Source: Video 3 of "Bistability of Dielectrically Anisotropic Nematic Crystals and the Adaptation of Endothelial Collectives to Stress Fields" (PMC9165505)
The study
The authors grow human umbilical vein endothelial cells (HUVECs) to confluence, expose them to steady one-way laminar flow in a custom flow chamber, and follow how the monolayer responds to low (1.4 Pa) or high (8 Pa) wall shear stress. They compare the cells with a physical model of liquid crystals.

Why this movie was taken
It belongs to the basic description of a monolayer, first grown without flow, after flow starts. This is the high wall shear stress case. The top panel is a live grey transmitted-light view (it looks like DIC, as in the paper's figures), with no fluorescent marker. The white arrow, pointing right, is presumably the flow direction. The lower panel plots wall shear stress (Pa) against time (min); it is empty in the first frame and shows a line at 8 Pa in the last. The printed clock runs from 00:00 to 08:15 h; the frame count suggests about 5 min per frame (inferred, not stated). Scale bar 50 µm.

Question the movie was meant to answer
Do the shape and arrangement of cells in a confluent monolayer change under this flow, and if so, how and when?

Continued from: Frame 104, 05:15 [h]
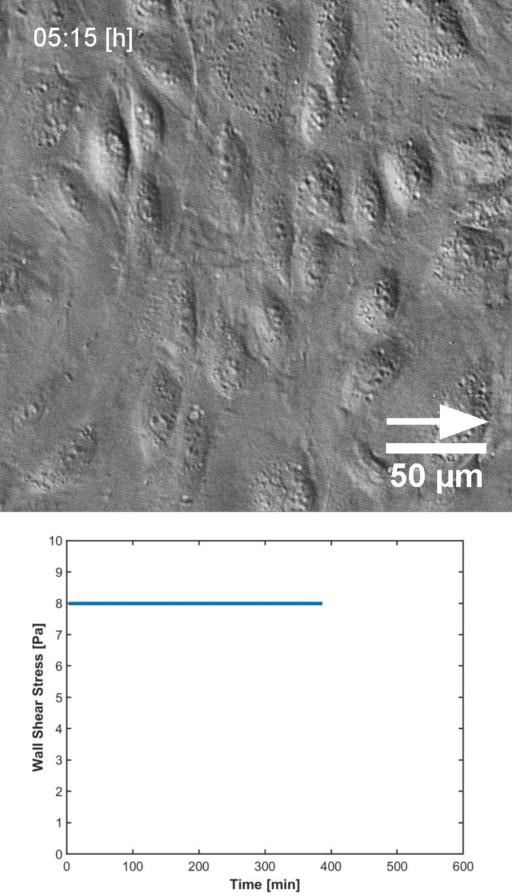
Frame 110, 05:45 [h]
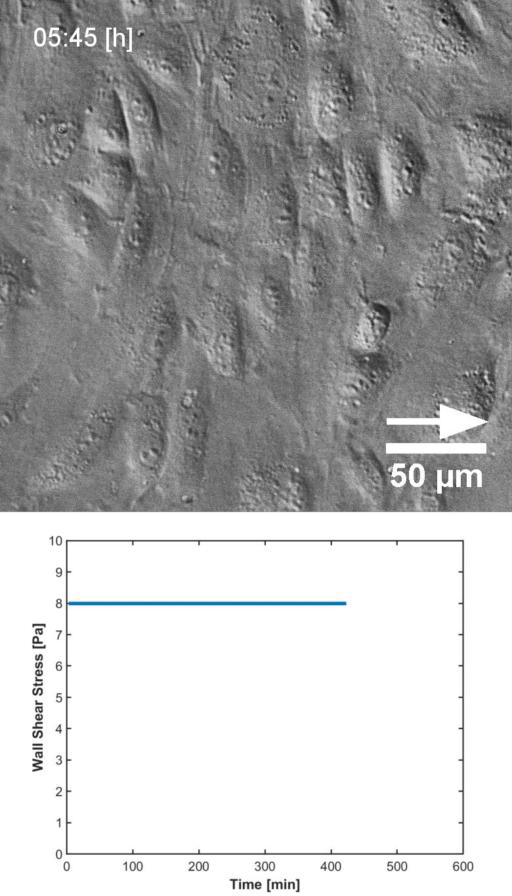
The monolayer adds a cell: the tall upper upstream cell divides. Its smooth, swollen body shows a bar parallel to flow by 05:25–05:30, probably condensed chromosomes, which separates into two bars by 05:35. At 05:40 a furrow splits it into two daughters stacked across flow, already flattening by 05:45. Nucleoli were still visible in this cell at 05:00, when it was already a long crosswise spindle, so its orientation came before mitosis; the swelling and sharp flank that followed were probably mitotic thickening. The division axis follows the mother's long axis, so new cells may inherit the local orientation, though one division cannot show a rule.

Crosswise order also advances without division. In the row of three, the outermost cell narrows and long upright borders sharpen. Two lower upstream neighbours slide past each other in opposite directions across flow, by roughly 10–15 µm, as active cells in a nematic-like layer could.

The compact central-downstream cell shifts about 14 µm across flow and shrinks to a raised, steep-edged body, perhaps contracting or rounding for mitosis. No lasting gap is evident.

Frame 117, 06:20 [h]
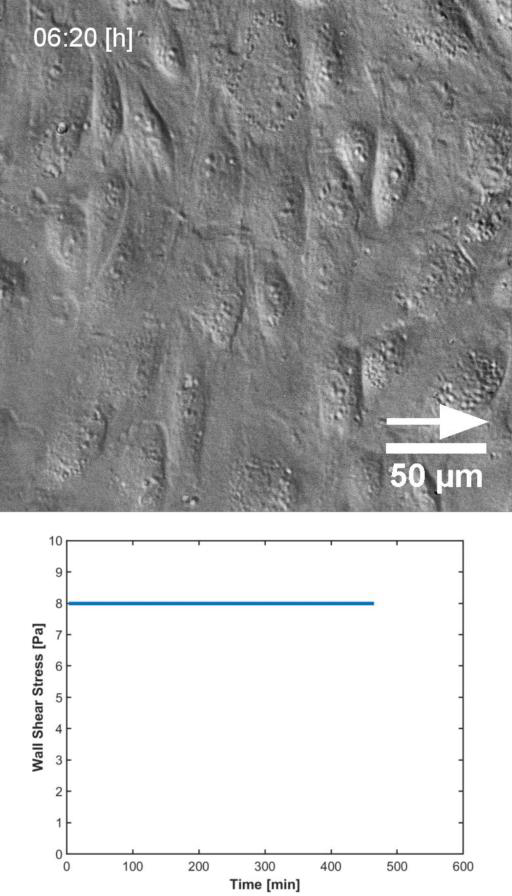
The monolayer keeps building crosswise order through neighbours sliding past one another. The compact central-downstream cell re-spreads between 05:50 and 06:00 without dividing, so its rounding was probably transient contraction rather than mitosis. It glides roughly 20 µm across flow while the neighbour it had been stacked against moves about 10–14 µm upstream, leaving the two side by side along a sharp crosswise border.

After the division, both daughters settle onto the mother's axis. The upper one draws out as a narrow spindle across flow beside its older neighbour. The lower one stays directly below its sister, moving only a few micrometres, and by 06:20 has a narrow body with long flanks running across flow; an older oval cell slides past on its upstream side. In this one pair, orientation passes to both daughters, helped perhaps by crowding from upright neighbours.

In the row of three, the outer cell sharpens across flow while the middle one tilts and slides about 15 µm along it, so packing stays fluid. A ragged strand straightens by the downstream-edge granular cells, probably a tensed margin or retraction fibre, without an evident lasting gap.

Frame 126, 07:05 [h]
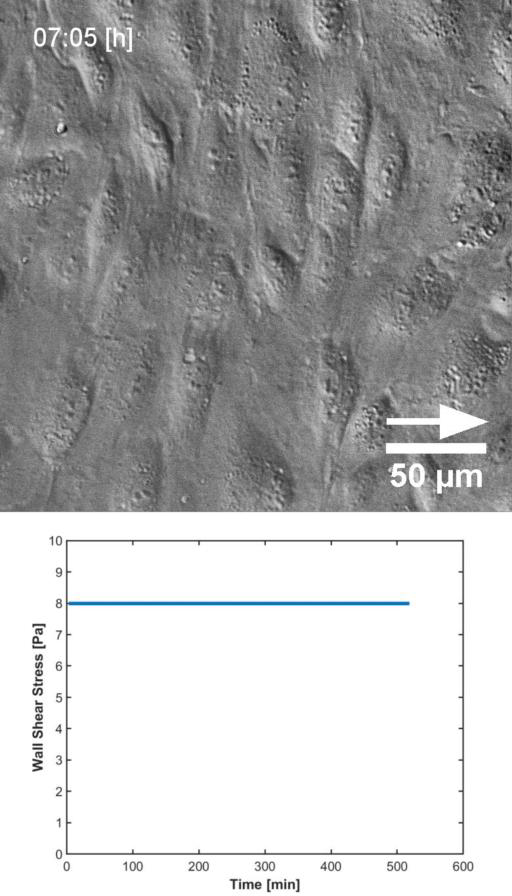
The monolayer now moves mainly along its crosswise axis, with neighbours sliding both ways. The compact central-downstream cell keeps gliding steadily, about 25 µm past the neighbour it had lain beside, which shifts roughly 7 µm the opposite way. The two-way traffic, at right angles to the arrow, fits active cells in a nematic-like layer better than passive drag, and upstream travel is now slight.

A central cell suggests how such steps work: thin strands near its lower end bend and break up between 06:30 and 06:50, and its body moves about 13 µm the other way, mostly after 06:40. Release of rear attachments followed by contraction would explain that order.

In the row of three, one upright cell slides up beside its stationary partner. The older flow-parallel central strand fades while long crosswise ridges link successive cells, probably as contacts are remodelled. The granular cells near the downstream edge remain oblique, so order is still incomplete. I see no lasting gap.

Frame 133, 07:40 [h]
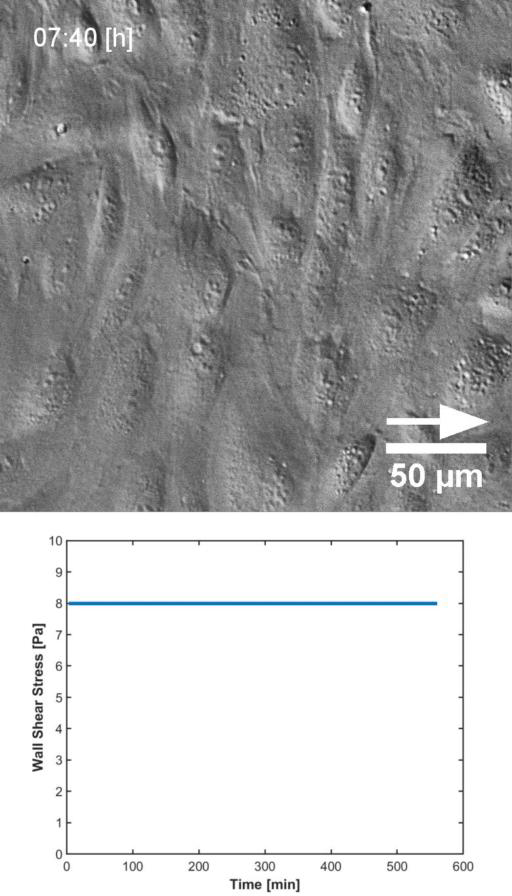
The monolayer now consolidates its crosswise order as cells keep gliding along that axis. The compact central-downstream cell, now in the lower sheet, continues about 20 µm across flow and 10 µm upstream at a fairly even pace, while its granular body draws out into an oblique spindle with a sharp downstream flank. Steady travel with elongation suggests active polarised migration. The upright neighbour beside it loses its long tapering border early on, probably as the shared contact is remodelled.

The central cell that had released its rear strands keeps moving about 15 µm the opposite way and flattens, so the two-way traffic persists. In the row of three, the outer cell slides about 10 µm across flow, and a long crosswise border sharpens beside its partner, consistent with parallel packing.

Alignment is still incomplete: granular cells near the downstream edge stay oblique. A broad flow-parallel band strengthens near the upper upstream cell but stays blurred while cell detail around it is sharp, so it probably lies above the sheet. Ragged lines in the centre look like folded margins, and a faint blurred patch beside them creeps about 20 µm downstream, as loosely held material or a lifted margin might; I see no clear gap.

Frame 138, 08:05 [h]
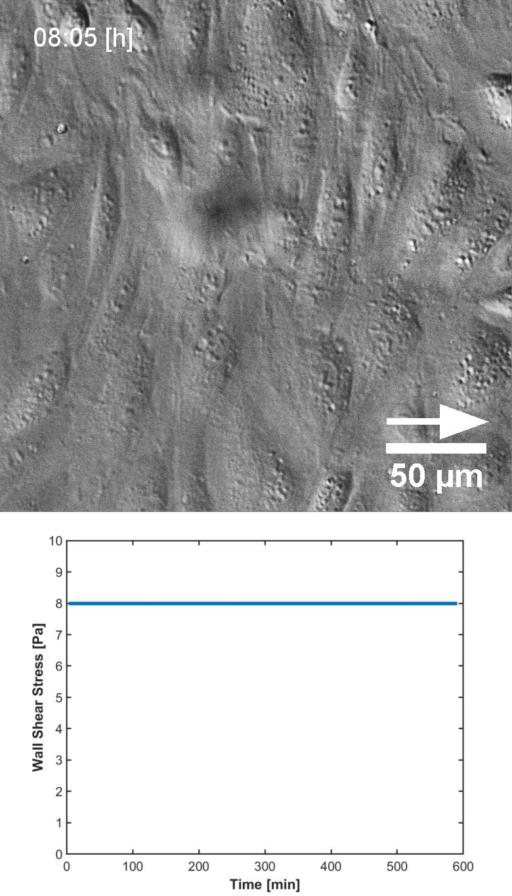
The monolayer's crosswise order holds, but a smooth blurred relief now builds in its centre. It darkens from the faint patch already there at 07:40, is obvious by 07:50 and reaches roughly 50–70 µm across by 08:05, while the ragged margins beside it break up and largely disappear. Its core wanders about 15–20 µm, downstream and across flow, far slower than anything carried freely by the flow. Cell detail is lost under the core while neighbouring granules stay sharp, so a tethered structure above the focal plane is likely. A cell rounding up or piling onto its neighbours, a lifted margin, or a clump caught on the sheet could each do this. The ragged lines may have marked a weakening site, though I see no open gap.

Elsewhere, the compact granular lower downstream cell keeps gliding, about 15 µm across flow and 11 µm upstream. Near the downstream edge, granular cells become more parallel but remain oblique. The blurred band near the upper upstream cell leaves that site and appears to shift downstream as it weakens, as an overlying strand could.

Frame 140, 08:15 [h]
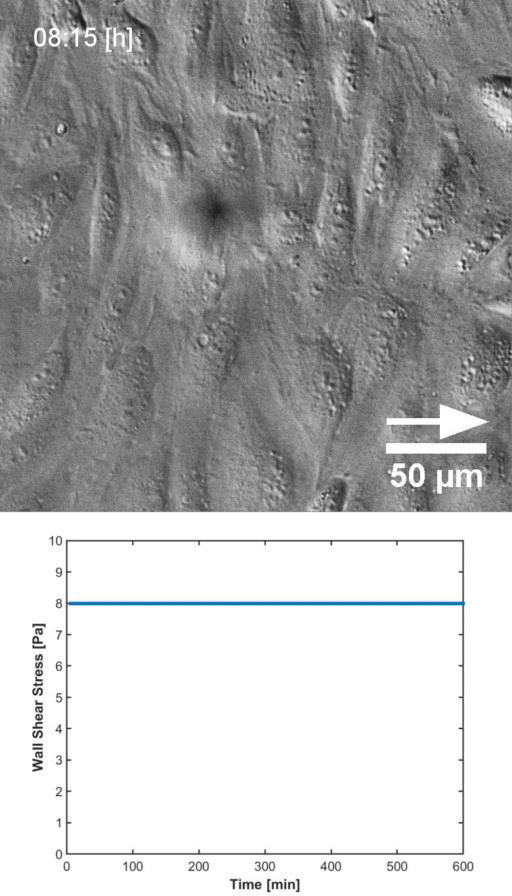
The monolayer ends the movie ordered mainly across flow, with no visible turn toward the flow axis. Spindle bodies and long borders stay crosswise in the centre and upper sheet, while granular cells near the downstream edge remain oblique. Under this sustained 8 Pa, cells therefore stay attached and remodel into an incomplete, nematic-like crosswise order. Active migration and side-by-side packing probably built it, but this movie alone cannot prove shear as the cause.

Local remodelling continues: the compact granular lower downstream cell glides out of view, leaving a sharp oblique border behind it, and a smooth curved margin shows beside the granular cell in the centre-downstream sheet, perhaps a lamellipodium or overlap.

The central relief contracts to a compact, darker, blurred core that barely moves, with cell texture sharp around it. That favours a rounded cell or clump held above the sheet over a broad lifting of the monolayer, but an out-of-focus object is still possible. I see no open gap.

The shear plot reaches 600 minutes while the clock reads 495, so response times are uncertain.

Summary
These HUVECs form a one-cell-thick barrier whose cells crawl and change shape while remodelling the contacts that join them. At 00:00 they share no axis. Shear of 8 Pa is on from the 5-minute frame. From about 00:20 to 01:30 most bodies lean downstream, first at roughly 8–10 µm per hour and then more slowly, while elongating and shortening in conflicting directions; a few flow-wise spindles (to 02:25) do not last. From 01:35 net movement reverses and stays upstream, about 4–6 µm per hour until 05:00, then fading to 1–2 µm per hour; delayed rear release behind several cells suggests active migration. A loose row of crosswise-to-oblique cells appears by 03:55, reaches the upper sheet by 04:50, and tightens by 05:15 as neighbours pack side by side. One cell divides at 05:25–05:45. Later, cells glide mainly across flow, in both directions. At 08:15 most readable bodies and long borders lie across flow, some still oblique, with no lasting gap visible; a blurred structure, probably above the sheet, sits in the centre. Junctional coupling and actomyosin probably drive this, but neither is labelled.

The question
Yes for arrangement, partly for shape. The dominant axis of the cell relief stays about 40–45° from flow until 02:55, turns some 25° toward crosswise by 05:15, and ends about 73° from flow (DIC shading biases the absolute angle). Cells thus turn mainly perpendicular to flow, gradually, over roughly three to five hours. Many bodies also become longer and narrower, but faint margins prevent measuring whole-cell shape. This field alone cannot exclude spontaneous ordering, but the paper's companion movies make shear the likely cause: at 1.4 Pa many cells come to lie along or oblique to flow; a wider monolayer at 8 Pa turns crosswise over about eight hours and loses that order after shear is stepped down; and a crosswise layer dropped from 8 to 1.4 Pa relaxes toward the flow axis. Isolated cells do not turn crosswise even at 7.5 Pa, which points to a collective response. Timing is uncertain, because the shear plot runs about a fifth faster than the printed clock (600 versus 495 min).

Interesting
1. Movement reverses from downstream to upstream (about 01:35) more than an hour before the common axis turns, and body axis and travel direction often differ. Migration polarity and elongation may therefore be controlled separately. The 1.4 Pa companion shows no sustained upstream drift. In other work, drag pushes nuclei downstream and polarises confluent cells upstream (PMC3798183), which would fit this order. The whole field jumps about 3 µm just before 01:35, so a disturbance could have set the timing. High confidence in the motion, moderate in the interpretation. Test: track nuclei, Golgi and membrane under flow, no flow and reversed flow.

2. Neighbours slide past each other in opposite directions along the crosswise axis (05:45–07:40), as crosswise motion comes to exceed motion along flow. This could be active nematic-like motion that spreads alignment by contact. High confidence in the motion, low in the mechanism. Test: map velocity and orientation fields, then weaken VE-cadherin or inhibit myosin II.

3. An attached cell divides under 8 Pa. It was already a crosswise spindle before mitosis, its daughters are stacked along the same axis, and both then elongate that way. Tissue orientation may guide division and pass to the daughters. High confidence in the division, low in any rule. Test: label chromatin and membranes, and compare many division axes with neighbour orientation, with and without flow.

